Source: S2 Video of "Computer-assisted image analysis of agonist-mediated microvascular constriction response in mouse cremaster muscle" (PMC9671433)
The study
The authors film small blood vessels in the exposed cremaster muscle of living, anaesthetised male C57BL/6 mice, fed a standard or a high-fat diet, and develop automated image analysis to measure arteriole diameter and blood flow velocity despite tissue movement.

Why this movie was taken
It is the histamine-treated recording; a companion movie shows an arteriole in vivo with no histamine mentioned in its caption. Histamine was given in rising doses from 1 µM to 1 mM, with recording started 1 min later; the analysed videos used 1 mM. The caption does not give the dose or the diet of this mouse. It is a single greyscale panel of transmitted light through a ×50 objective, with no fluorescent marker, label, clock or scale bar. Camera: 2000 frames/s, 640 × 640 pixels, 0.34 µm per pixel (field about 218 µm wide). The file has 50 frames, about 25 ms if they are consecutive camera frames, which is not stated. The arterioles studied were 20 to 30 µm wide at baseline; the frames do not mark which vessel is meant.

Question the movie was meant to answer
After histamine, what can be seen of the arteriole, its wall and the blood moving in it, and how much does the surrounding tissue move?

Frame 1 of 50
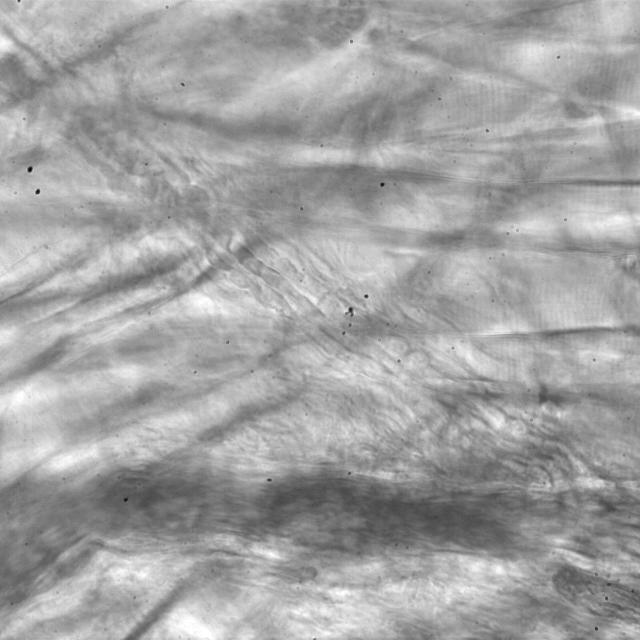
This is living cremaster, a thin muscle sheet whose striated fibres, with faint cross-banding on the right, are fed by arterioles and drained by venules. An arteriole is an endothelial tube wrapped in smooth muscle, and the tone of that muscle sets the diameter and so the flow to the capillaries. Histamine can push tone either way: in mouse ear it dilates arteries and veins through H1 receptors and nitric oxide and loosens venular junctions (PMC4497677), while in human umbilical vein H1 receptors mediate constriction (PMC10262558).

With no label, contrast comes from haemoglobin absorption and refraction. The broad dark band across the lower field, roughly 25 to 30 µm wide, is a blood-filled vessel, its cells merged into a streaky column. The oblique bundle of fine parallel lines is probably the wall of a second vessel: in the companion recording of this same field, whose caption mentions no histamine, a plainly blood-filled vessel about 25 µm wide lies along it. Here the bundle encloses only a narrow channel, and the broad vessel also looks slimmer than its roughly 43 µm in the companion. That suggests constriction rather than dilation, though one pair of recordings cannot prove histamine caused it.

One frame cannot show flow. Over about 25 ms, blood may shift visibly, whereas tone should barely change.

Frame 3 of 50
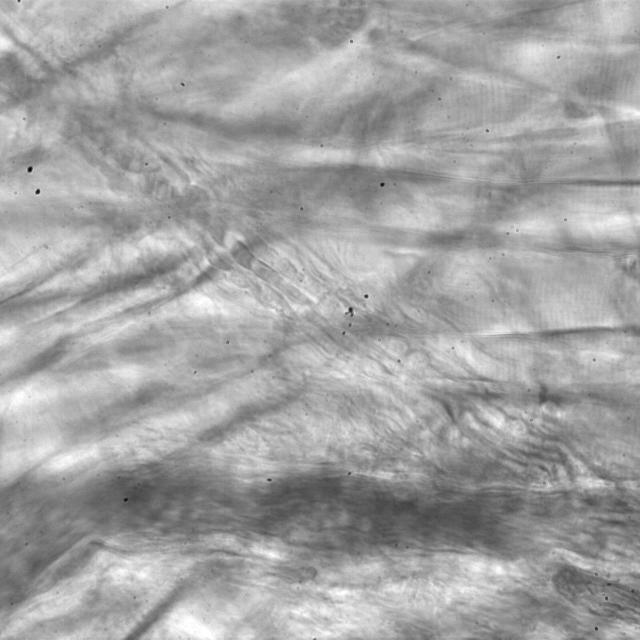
Blood is moving through the vessels while the muscle around them stays almost still. In the broad lower vessel the red cells redistribute from frame to frame: fine streaks rearrange and drift left by roughly 2 to 3 µm per frame. The darkest stretch, by contrast, keeps its ends where they were, so its darkness may belong to that place in the vessel rather than to a travelling group of cells. The column's outer edges also keep their place, so this is a change in cell arrangement rather than in calibre. No single cell can be followed yet.

The fine lines of the oblique strip also change, most clearly near its junction with the lower vessel, where a dark wedge sharpens and curved bands reshape. Neighbouring striated fibres hold position, so whole-tissue motion cannot explain this. The strip therefore contains a perfused lumen with streaming, deformed red cells, and the fine lines that do not change are probably its wall.

If frames are consecutive, this took about 1 ms, far too short for histamine to alter tone visibly.

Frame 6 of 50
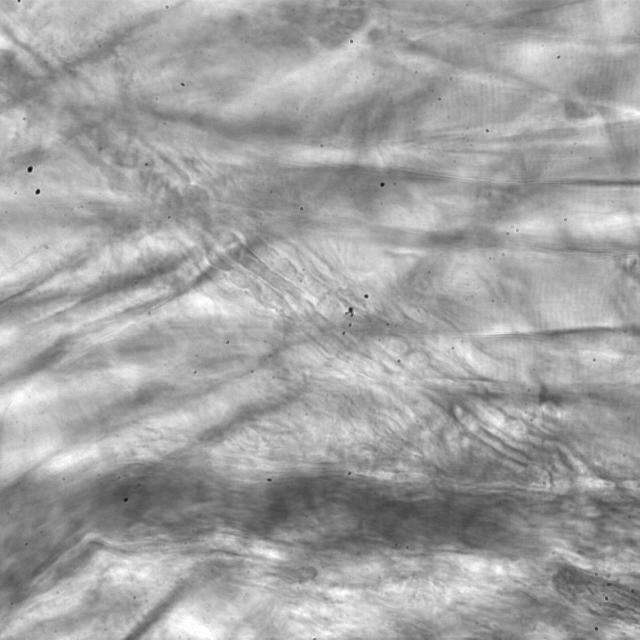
Red cells keep streaming leftward in the broad lower vessel, by about 2 to 3 µm per frame, or 5 to 7 mm/s if frames are consecutive. The two dense stretches and the paler gap between them do not travel with the cells; they stay where they were while fine streaks pass through them. Their darkness is therefore probably set by the place, for example by a deeper lumen or overlying tissue, and not by a packet of cells produced upstream.

Beside this vessel, the stacked curved bands in the oblique strip loosen into longer parallel lines, and a pale, dark-edged loop advances up the strip, away from the lower vessel. Moving cells continue through the lower vessel's upper margin into the strip, so the two are probably connected, with blood dividing between them; a vessel that splits in the direction of flow is arteriolar. Shear probably stretches and aligns the deformable red cells as they enter this branch.

The striated fibres and vessel margins hold still, so the flow, rather than tissue motion or a change in tone, explains these shifts.

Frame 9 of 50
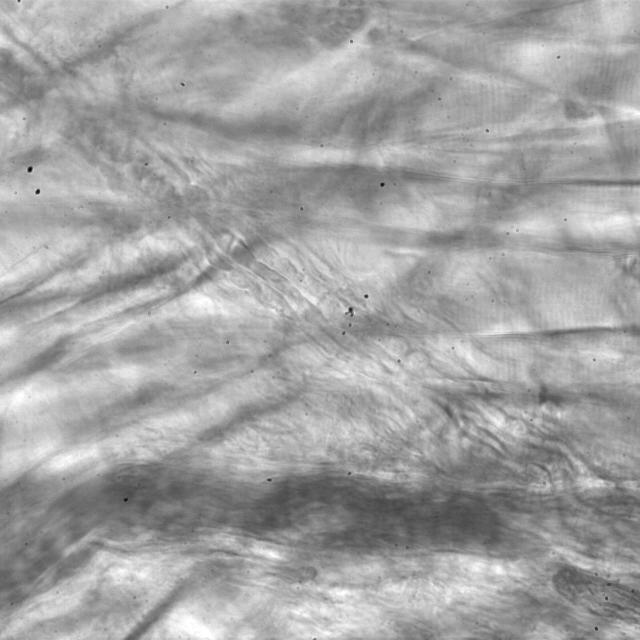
Red cells in the oblique strip keep streaming up it, away from the broad lower vessel, which strengthens the reading of the strip as a branch that the broad vessel feeds. The lower end of the long parallel lines slides up the strip by roughly 6 to 8 µm in ordered steps, while fresh curved bands gather behind it beside the lower vessel. New cells are therefore probably following the first group, sheared as they round the turn into the branch. The loop ahead narrows into a dark wedge that moves only slightly, so the local wall shape may hold or deform cells there. If frames are consecutive, cells entering the branch move at roughly 5 to 6 mm/s.

In the broad vessel, streaks slip left at a similar speed through the dense stretch. Its mid-lumen tail moves left by a few micrometres with them, but averaged across the lumen its right-hand end has hardly shifted, so the cells travel and the dark stretch does not.

Striations and vessel margins stay put, so this interval shows flow but no measurable change in calibre.

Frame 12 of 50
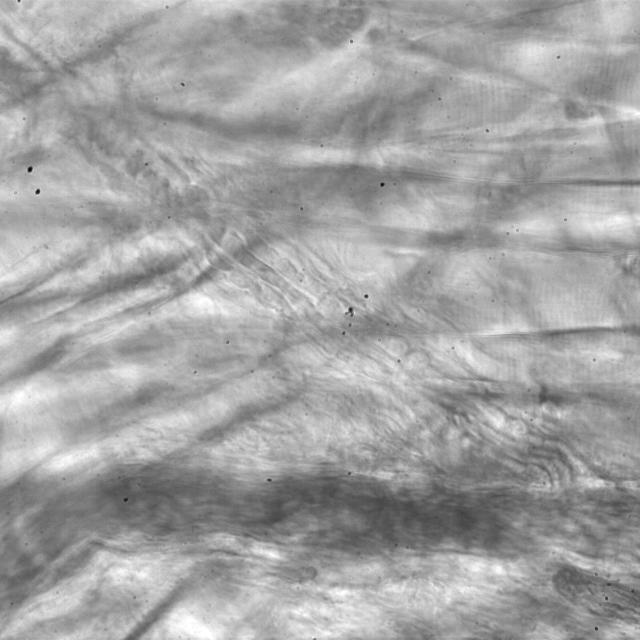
Red cells keep entering the lower end of the oblique branch, where the loose curved bands of three frames ago have become a tight nest of arcs beside the broad vessel. Similar stacked arcs formed and loosened earlier, so the turn at the branch mouth probably bends successive cells the same way. Ahead of them, the long parallel lines break into shorter pieces and small loops and can no longer be followed as one group. Farther up, several fine lines flank the moving cells and hold their place; these are the vessel wall or the tissue against it rather than blood.

In the broad vessel, the dense stretch's right-hand end becomes more diffuse at mid-lumen and lies about where it did, although cells should have travelled roughly 8 µm in this time. That again favours a dark stretch fixed in place with blood passing through it. At the left-hand bend, streaks still shift down the limb, supporting continued leftward flow.

Margins and striations stay put, so no calibre change is visible.

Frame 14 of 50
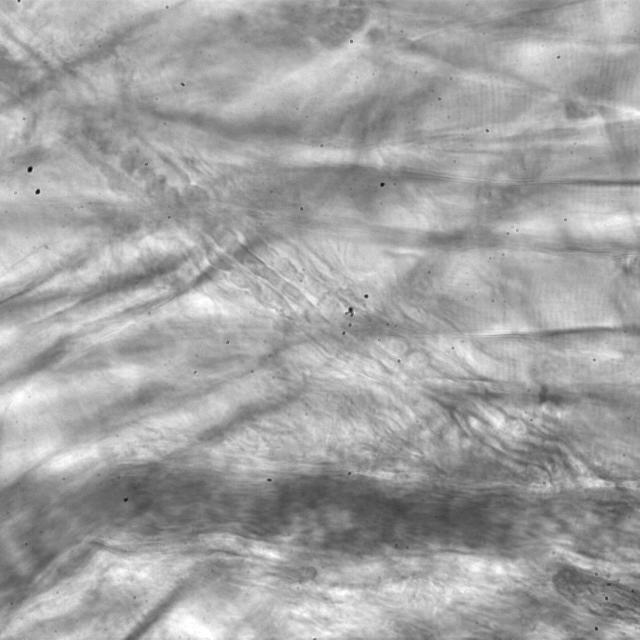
Red cells again unbend as they move up the oblique branch: the tight nest of arcs beside the broad vessel slides slightly up the strip, then opens into longer, wavy lines. The same sequence appeared between frames 3 and 6, so successive groups of cells are probably bent as they turn into the branch and drawn out by shear farther along. That supports a fixed local flow pattern at the branch mouth.

In the broad vessel, a mottled pale patch opens inside the dense stretch, mainly toward the lower wall, and its texture drifts left by about 2 to 3 µm per frame. It is probably a pocket of plasma or loosely packed cells, seen where the column already looks thinner or paler. At the left-hand bend, pale bands slip several micrometres down the limb, confirming leftward flow, while the ends of the dense stretch stay in place.

Striations and vessel margins hold still, so neither tissue displacement nor calibre change is measurable.

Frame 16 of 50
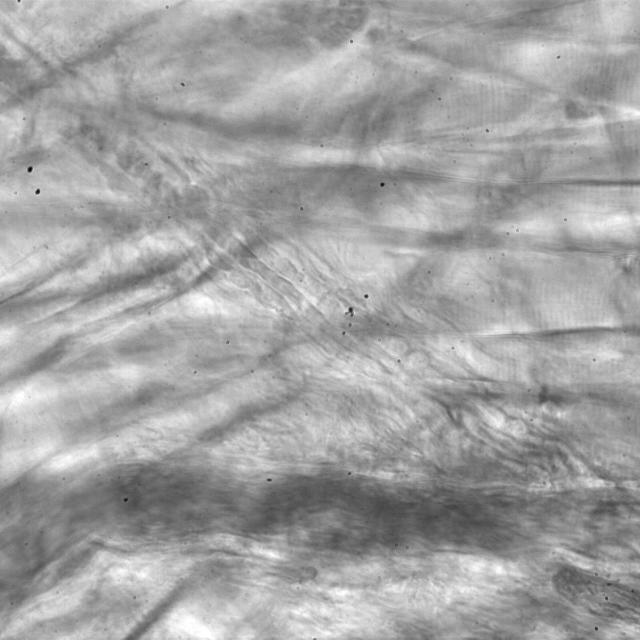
Red cells keep carrying their uneven packing leftward through the broad vessel. The pale pocket near its lower wall drifts about 5 µm left and becomes less mottled, while denser blood arches over it. Its cells are probably mixing with neighbouring layers as they travel. At the left-hand bend, the pale bands pass on down the limb with little change in overall density.

In the oblique branch, the wavy lines shorten and bend again near the broad vessel. Ahead of them, a pale, dark-edged gap becomes clearer at the place where the dark wedge kept forming. A short side branch leaves the strip there, and red cells move down it away from the strip at about 1 µm per frame. Cells at this spot are therefore probably being divided between two paths and deformed against the dividing wall. Elsewhere, deformable red cells are known to linger at such points (PMC13351919). Much farther up the strip, rounded dark bodies change contrast and spacing; these are probably red cells, moving more slowly where the lumen widens.

Striations and both margins of the broad vessel stay put, leaving no measurable tissue motion or calibre change.

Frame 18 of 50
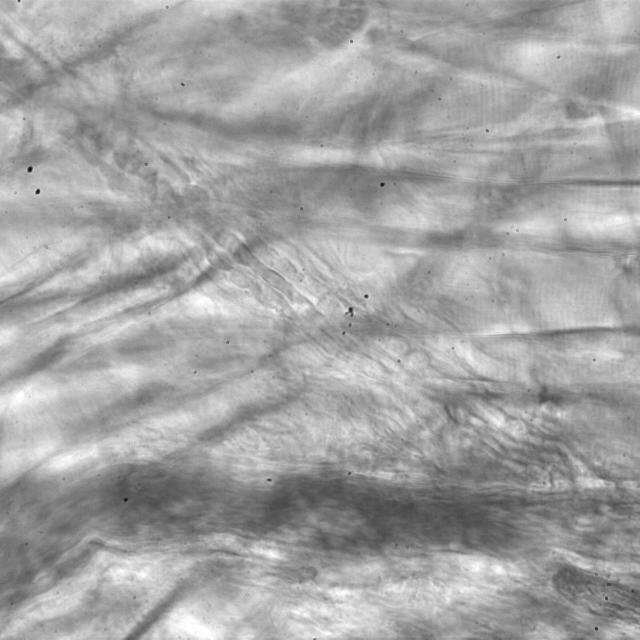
Red cells keep streaming through the broad vessel, and the paler stretch upstream of the dense one becomes more streaked: dark clumps give way to pale, lengthwise bands. Plasma-rich layers probably lie between files of cells here. The pale pocket inside the dense stretch enlarges toward mid-lumen while cell texture through it keeps moving left by about 2 to 3 µm per frame; its outline changes too much to serve as a marker.

In the oblique branch, the wavy lines near the broad vessel re-form and the dark wedge at the side branch becomes shorter. Pale, dark-edged ovals beside it hold position just outside the moving column. They are therefore more likely wall cells or folds of the narrowed wall than streaming blood. Farther up, the rounded bodies again change outline and spacing, supporting red cells there.

Fine lines flanking the lumen, striations and vessel margins stay put, so neither tissue motion nor a calibre change is measurable.

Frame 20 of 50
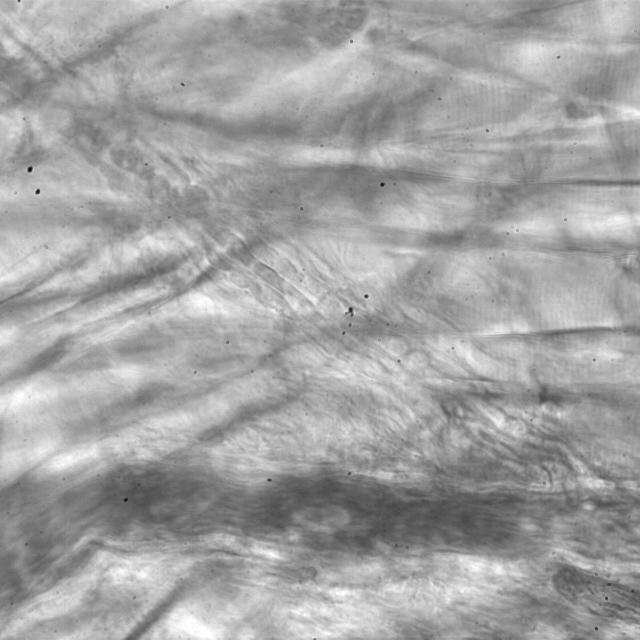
Red cells in the broad vessel now surround a compact, well-defined pale pocket: the ragged patch inside the dense stretch closes into an oval roughly 20 µm long and 8 µm across. Its centre drifts left by about 3 µm, less than the roughly 5 µm travelled by the cell texture through it, so part of its paleness probably belongs to that place in the vessel. It is probably plasma or sparse cells enclosed by denser layers. A white cell, which lacks haemoglobin, would also look pale, but a single one is unlikely to be this long.

Ahead of it, the left end of the dense stretch stays in place, and streaks pass on toward the left-hand bend, keeping the leftward direction consistent.

In the oblique branch, lines beside the broad vessel shorten and curl again. Farther along, the dark wedge still marks the side branch, and the ovals beside the lumen stay put, as wall cells would. Striations and vessel margins show no measurable displacement or calibre change.

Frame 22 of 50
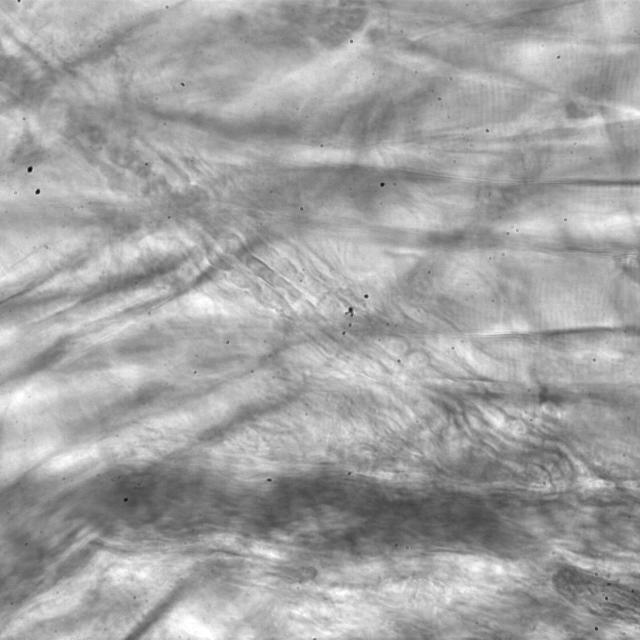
Blood in the broad vessel shears its own uneven packing apart. The compact pale pocket loses its outline within two frames, leaving slanted, pale streaks that lie slightly farther left and toward the lower wall. Cells near mid-lumen travel faster than those near the walls, so the layers probably stretched the plasma and drew red cells into it, or it left the focal plane. So quick a loss argues against a white cell, which should keep its shape. The right-hand end of the dense stretch changes texture but hardly moves, while the cells in it advance by about 5 µm.

Where the oblique branch leaves the broad vessel, red cells again form a tight nest of arcs, as in frame 12, strengthening the idea of a fixed flow pattern at the branch mouth. Farther along, the dark wedge at the side branch opens into parallel lines while the nearby pale oval stays put: the wedge is moving cells, and the oval is wall.

Striations and vessel margins do not measurably shift.

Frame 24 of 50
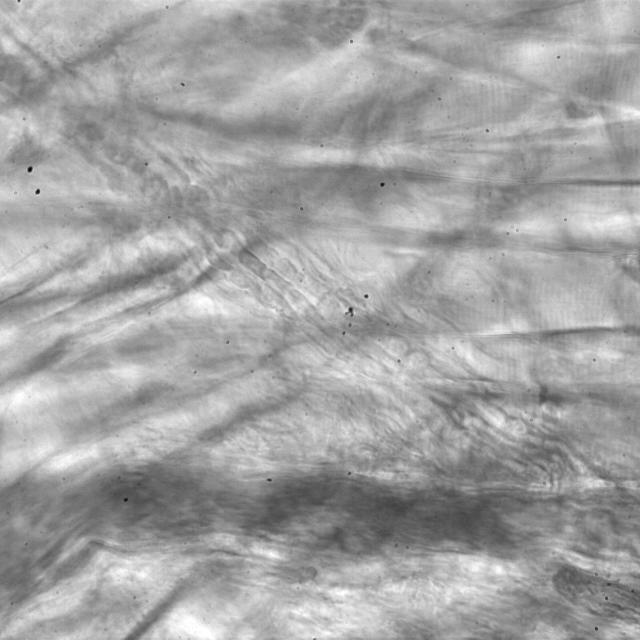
Red cells far up the oblique branch, beyond the fine lines that hold still, now stand out as a cluster of scalloped, rounded outlines, each about 6 µm across. That is close to the width of a mouse red cell, and their arrangement has changed since frame 22. The moving column is continuous from here down to the broad vessel, so the whole branch is perfused. Cells move more slowly in this wider part than in the narrow middle, as expected if the same flow passes both. Beside the broad vessel, the tight nest of arcs opens again into steeper, wavy lines, so the bending and unbending seen earlier recurs.

In the broad vessel, the slanted pale streaks smear further toward the lower wall, as expected from continuing shear and mixing. The mid-lumen tail of the dense stretch slips left by a few micrometres as its cells move on, but its other edges keep their place. Blood at the left-hand bend becomes paler, so more dilute blood is probably arriving there.

Striations and vessel margins do not measurably shift, so neither tissue motion nor a calibre change explains these patterns.

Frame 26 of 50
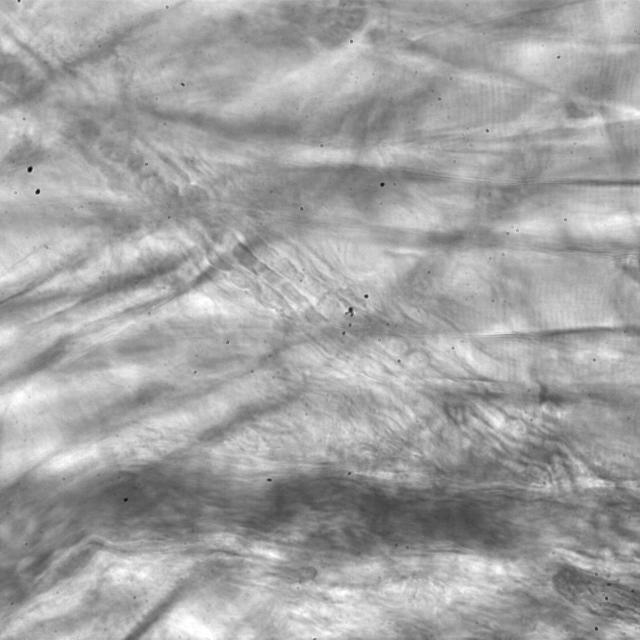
Red cells move through the middle of the oblique branch as well. Two fixed fine lines about 8 µm apart bound the moving cells there, so they are the edges of a lumen barely wider than one red cell, and the further fine lines outside them are probably narrowed, folded wall. A short dark segment edges about 3 µm up between them and a pale loop ahead of it disappears. A pale gap, 10 to 14 µm long, also enters this narrow part from below and moves up it with the cells; it is probably plasma. Far up the branch, the scalloped outlines soften as their arrangement changes again.

Beside the broad vessel, the arcs open further into fewer, steeper lines, and cells at the side branch fold into small loops, as they would when dividing between two paths. The pale oval next to them stays put in the wall.

In the broad vessel, the right-hand end of the dense stretch blurs without a clear retreat. Blood at the left-hand bend pales further and shows dark clumps, so dilute, uneven blood is still passing through. Striations and vessel margins show no measurable shift.

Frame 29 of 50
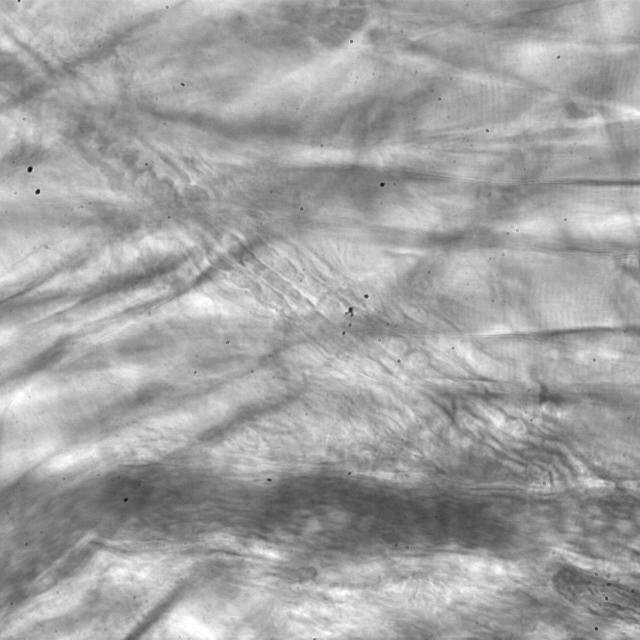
Red cells beside the broad vessel bend into another nest of arcs: the steep lines first lengthen along the oblique branch, then gather into a fan of close, concentric curves. This repeats the earlier bending cycle and again favours a fixed flow pattern at the branch mouth. Farther along, the small loops at the side branch collapse into a dark V, as cells probably press against the point where the lumen divides. Midway up, the pale gap advances roughly 10 µm up the narrow lumen, with red cells ahead of and behind it.

In the broad vessel, a narrow, dark band of closely packed cells spans the lumen and is carried left inside the dense stretch, about 8 µm in two frames' difference or slightly more. It crosses while the stretch's own ends stay in place, which shows most directly that cells move through a darkness fixed to that part of the vessel. A mottled pale patch clears near the lower wall, and the clumps at the left-hand bend give way to more even, streaked blood.

Striations and vessel margins show no measurable shift.

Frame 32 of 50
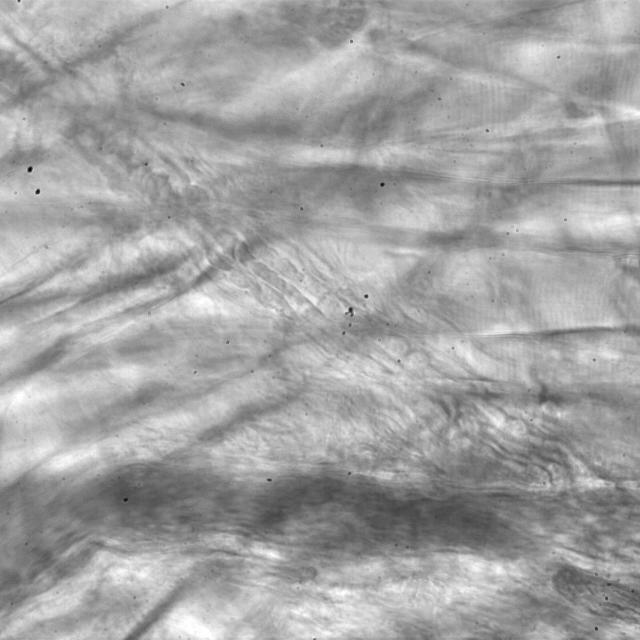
Red cells carry the narrow dark band steadily left through the broad vessel, by about 9 µm in three frames, or close to 6 mm/s if frames are consecutive. The band stays nearly straight across the lumen, so the densely packed cells in it travel at nearly the same speed. The right-hand end of the dense stretch becomes more slanted as streaks pass through, but its average place does not change. Inside the stretch, the mottled pale pocket spreads into a smoother area under an arch of denser blood, probably as cells mix into the plasma.

In the oblique branch, the fan of arcs partly merges into fewer long curves, then separates into several bands again. The V at the side branch breaks up and re-forms as a short curved segment, as deforming red cells would, while the pale oval beside it stays put. Midway up, the lines give way to rounded outlines, supporting cell passage there, and the pale gap moves on with them.

Striations and vessel margins show no measurable shift.

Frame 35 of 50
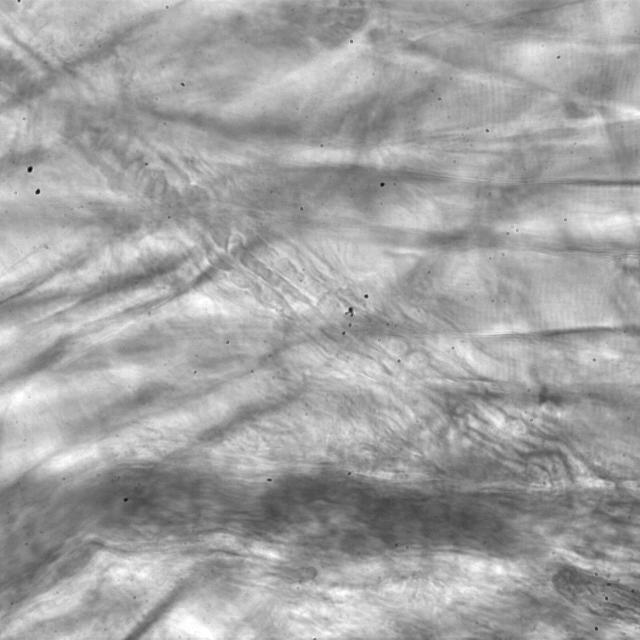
Red cells in the oblique branch are again bent where it leaves the broad vessel: several loose bands gather into fewer, darker curves that run along the branch and turn sharply toward the vessel's upper margin. The repeated turn at one place fits a fixed branch mouth that steers the cells, and moving cells cross the margin line here, although that line looks continuous beneath the curves. At the side branch, the short curved segment fades into a small knot with longer lines trailing toward the bend, further evidence of deforming cells. Midway up, the pale gap slides on up the narrow lumen with rounded cell outlines around it, and farther up scalloped cell outlines become clearer.

In the broad vessel, the dark transverse band loses contrast as it nears the left part of the dense stretch, and the smooth pale pocket breaks into patches nearer the lower wall, probably as cells mix into plasma. The dense stretch's right-hand end keeps roughly its position while upstream streaks change, again favouring a darkness fixed in place.

Striations and vessel margins show no measurable shift.

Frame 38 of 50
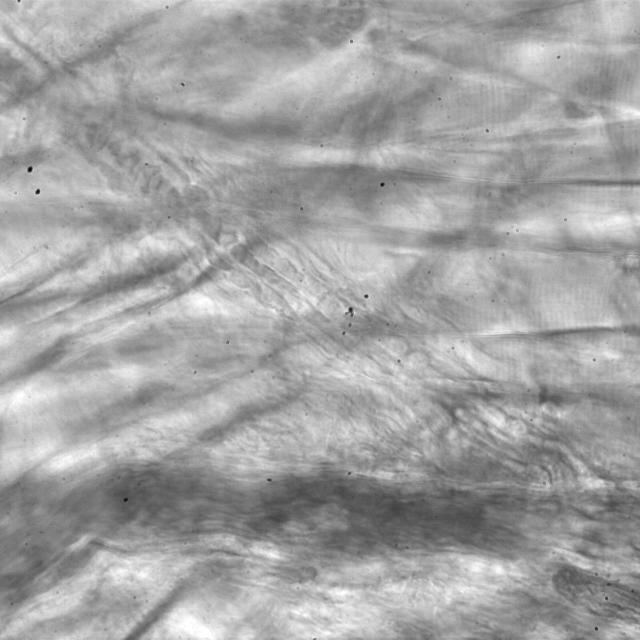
Red cells carry the mid-lumen tail of the dense stretch left along the broad vessel, by roughly 4 to 7 µm over three frames, at the pace of the cell texture around it. Nearer the walls and averaged across the lumen, the stretch's right-hand end hardly moves, so this is a patch of cells moving within it rather than the whole stretch travelling. If frames are consecutive, the cells move at about 5 mm/s. Streaked, more dilute blood follows, and inside the stretch the scattered pale patches join into a clearer plasma-rich pocket.

In the oblique branch, the few dark curves beside the broad vessel split into a nest of finer, closer arcs, as a new group of cells rounds the same bend. At the side branch, the small knot darkens and forks, as cells dividing there might. The pale gap keeps advancing up the narrow middle, with separate rounded red cells behind it. The pale oval and two rounded outlines about 8 µm across stay put beside the lumen, probably cells of the narrowed wall.

Striations and vessel margins show no measurable shift.

